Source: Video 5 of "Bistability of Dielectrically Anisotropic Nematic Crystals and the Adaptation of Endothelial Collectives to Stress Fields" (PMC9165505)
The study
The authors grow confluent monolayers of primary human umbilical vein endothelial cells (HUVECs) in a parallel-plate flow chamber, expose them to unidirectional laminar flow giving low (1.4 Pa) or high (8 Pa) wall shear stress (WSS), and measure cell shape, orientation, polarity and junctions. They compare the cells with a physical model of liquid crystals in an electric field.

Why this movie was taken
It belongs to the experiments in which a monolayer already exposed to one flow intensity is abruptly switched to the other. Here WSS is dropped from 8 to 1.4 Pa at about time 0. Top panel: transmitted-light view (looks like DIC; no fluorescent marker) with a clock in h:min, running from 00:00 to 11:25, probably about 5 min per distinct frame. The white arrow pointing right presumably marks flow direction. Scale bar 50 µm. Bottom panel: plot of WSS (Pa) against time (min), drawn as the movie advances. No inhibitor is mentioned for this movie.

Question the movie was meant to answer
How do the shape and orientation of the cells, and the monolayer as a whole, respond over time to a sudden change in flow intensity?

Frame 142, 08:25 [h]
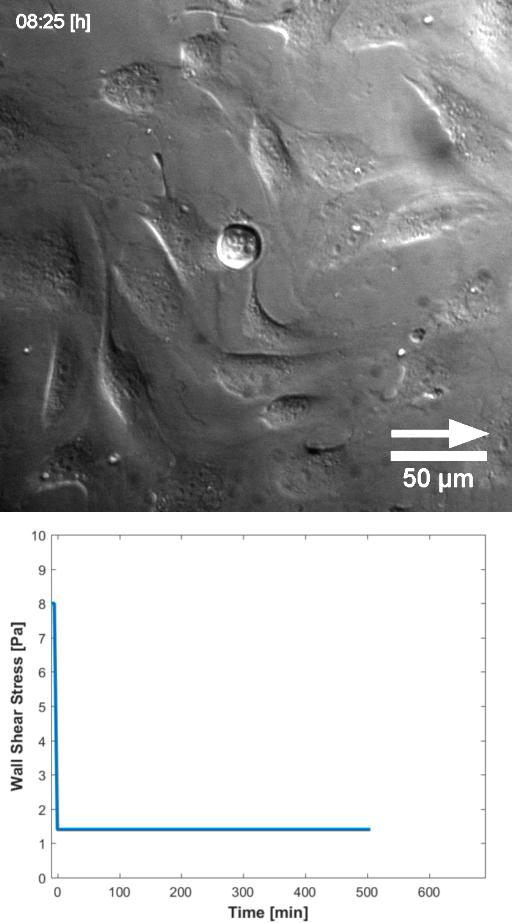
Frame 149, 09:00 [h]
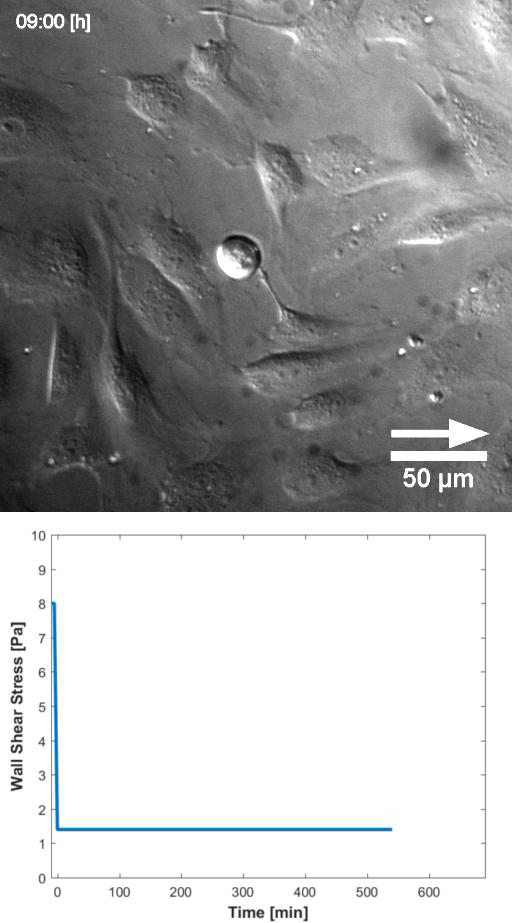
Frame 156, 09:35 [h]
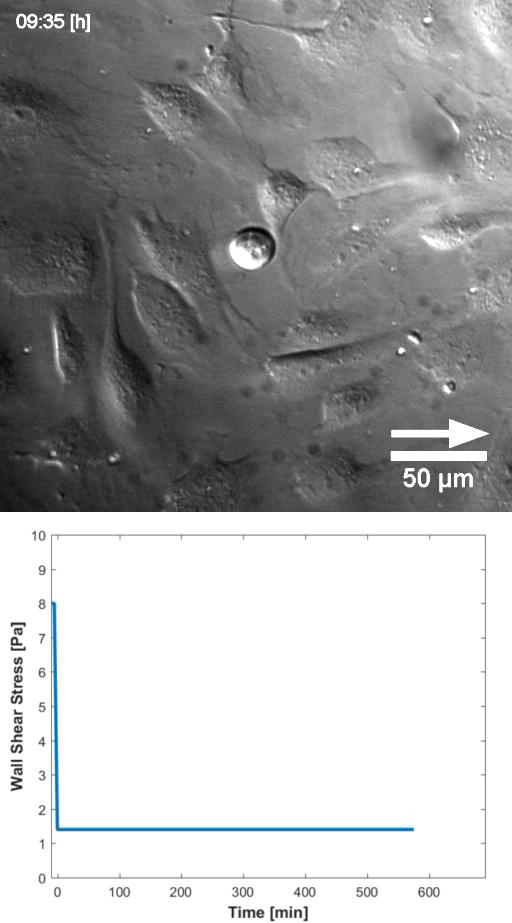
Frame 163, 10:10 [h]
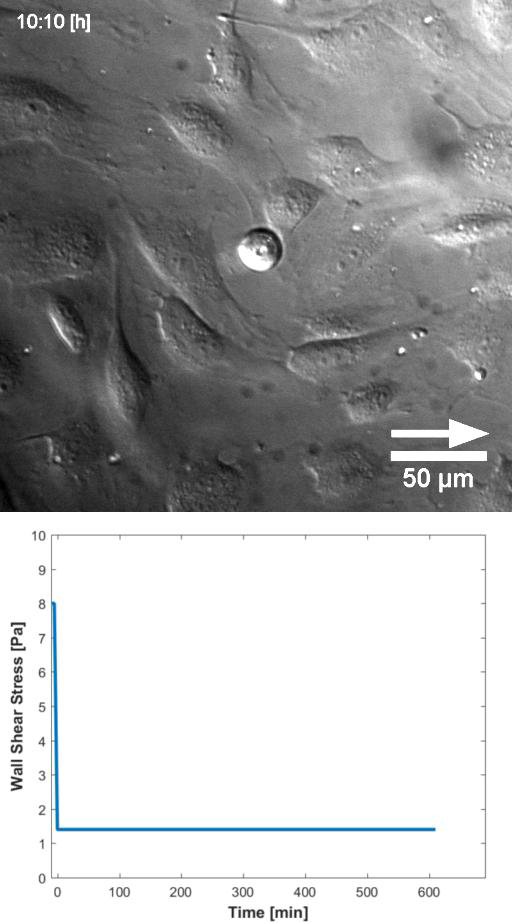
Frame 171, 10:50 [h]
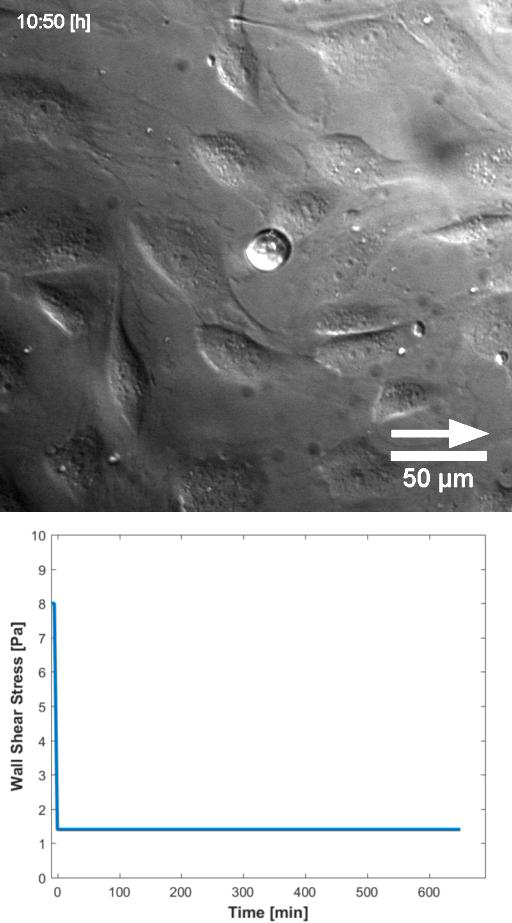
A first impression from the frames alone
The rounded cell seems to be pulled across the flow by its old partner's arm, then recoils when the arm lets go. Seen: while the partner's upper taper touches the rounded cell (about 08:05-09:05), the rounded cell moves roughly 14 µm across the flow toward the partner and hardly moves downstream. The arm thins to a beaded tether and is gone from the rounded cell by about 09:25. In that interval the rounded cell steps back roughly 4-5 µm the opposite way. Afterwards its cross-flow position is nearly constant and it moves mostly downstream, roughly 20 µm in two hours, beside the wedge-shaped cell above it. Distances are estimated by eye from the contact sheets. The notes called this motion drift. Known: tethers and cell-cell contacts can carry actomyosin tension. Inference: a poorly adherent cell acts as a passive force probe, showing that an old transverse arm was still under tension nine hours after the shear drop and that its release lets the partner turn.

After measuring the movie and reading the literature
Rounded cell jumps back when neighbour's arm detaches
In one event, a rounded, loosely attached blood-vessel cell crept about 12-14 µm across the flow while a neighbour's arm touched it, then moved back about 4 µm, starting in the same 5-minute interval in which the arm came off.

What is missing comes first. This is one event in one cell. Tension was not measured, nothing was cut or inhibited, and 5-minute frames cannot show whether the arm let go before or after the cell began to move. In Video S4 two other detachments could be compared and 0 of 2 produced a reversal, though neither is a close match.

The motion itself is real and better timed than the first reader reported. In a HUVEC layer after shear falls from 8 to 1.4 Pa, a former spindle cell rounds up. Template matching and an independent circle fit agree that it moves 14.5 µm across the flow and 3.3 µm downstream between frames 138 and 150. A neighbour's arm joins it at about frame 139, thins, is attached in frame 150 and is off in frame 151. In that same interval the cell reverses, moving back 4.1 µm in 15 minutes. This is the largest velocity change of its track, 5.2 px per frame against 2.9 for the next. Fixed specks stay still. Later it keeps its cross-flow position and drifts downstream.

I infer that a link including the arm held the cell, and that losing it let the cell relax (about 0.7). Several measurements speak against the simple version. The recoil lies 49-76 degrees off the arm's measured axis. The partner's body shows no clear counter-recoil and swung fastest before release, so release did not start its turn. The wedge cell above takes its largest step toward the rounded cell one frame later, and tissue to the left begins to shift. The drift began as the cell's own upper tail seemed to fail. A strained edge running from the partner to the left neighbour, visible at 151-152, would fit the direction better, but it is hidden beforehand. A link to the earlier 8 Pa alignment is untested.

The source paper does not show this event in the text passages read, Figures 2 and 4, the supplement text, or Figures S3-S5. It reports gaps, cell loss and VE-cadherin phosphorylation after the switch, and maps stress only during adaptation from static culture. The nearest known result is recoil on separation or laser cutting of colliding hemocytes; unbalanced pulling between HUVECs is also known. What remains new is the setting and the off-axis recoil, seen once.

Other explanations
1) The cell's own upper tail failing at about 137-141 began the drift. For: horn and flat top at 136-140, debris left at 141-143. Against: does not explain the reversal. About 0.4 as contributor to the onset.
2) Pull from the wedge cell above. For: its tip advances, takes its largest step at 151-152, and a later move of the rounded cell at 155-156 goes toward it. Against: its tip is short of the cell at 151, and its largest step follows the reversal. About 0.1-0.15.
3) Release from the left neighbour. For: contact seen at 144-148 while the cell had drifted upstream at 142-144. Against: contact is lost by 149-150 with the cell still moving down. About 0.05.
4) Active crawling or contact repulsion that itself breaks the arm. Not separable at 5-min sampling. About 0.1-0.15.
5) Stage motion. Excluded by the specks. Under 0.01. A brief flow pulse is unlikely, since most patches show no shared jump.
6) Rolling. Internal features change at 150-151, but the rim fit also translates; rolling may accompany the recoil.

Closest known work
Nearest: PMC4398973 (passages opened). Colliding Drosophila hemocytes build tension across a cell-cell adhesion, recoil together on separation, and move back when the link is laser-cut. Same: loss of a cell-cell link gives recoil. Differs: 1-s laser imaging, motile hemocytes, no flow, actin and myosin followed.
PMC4947187 (passages opened): HUVEC junctions under unbalanced actomyosin pulling move toward the pulling cell. Differs: no flow switch, rounded cell or recoil in the passages read.
PMC5988567 and PMC4552721 (listing only), not opened.
Left as new: only the setting, a rounding HUVEC nine hours after a shear drop, and its off-axis recoil, n = 1.

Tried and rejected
Threshold centroid (caught neighbouring bright areas). Stage drift (rejected). Simple axial recoil (direction does not match with either axis estimate). Counter-recoil of the partner's body (not clear). The same event in Video S4 (0 of 2). Texture test of the smooth area exposed after release (sd 2.5 against 4-6): gap or thin lamella undecided. Other contact changes of the same cell gave smaller velocity changes (tail debris 2.37, left contact gained 1.21, wedge contact 1.61 px/frame; loss of the left contact cannot be separated from the arm's release).

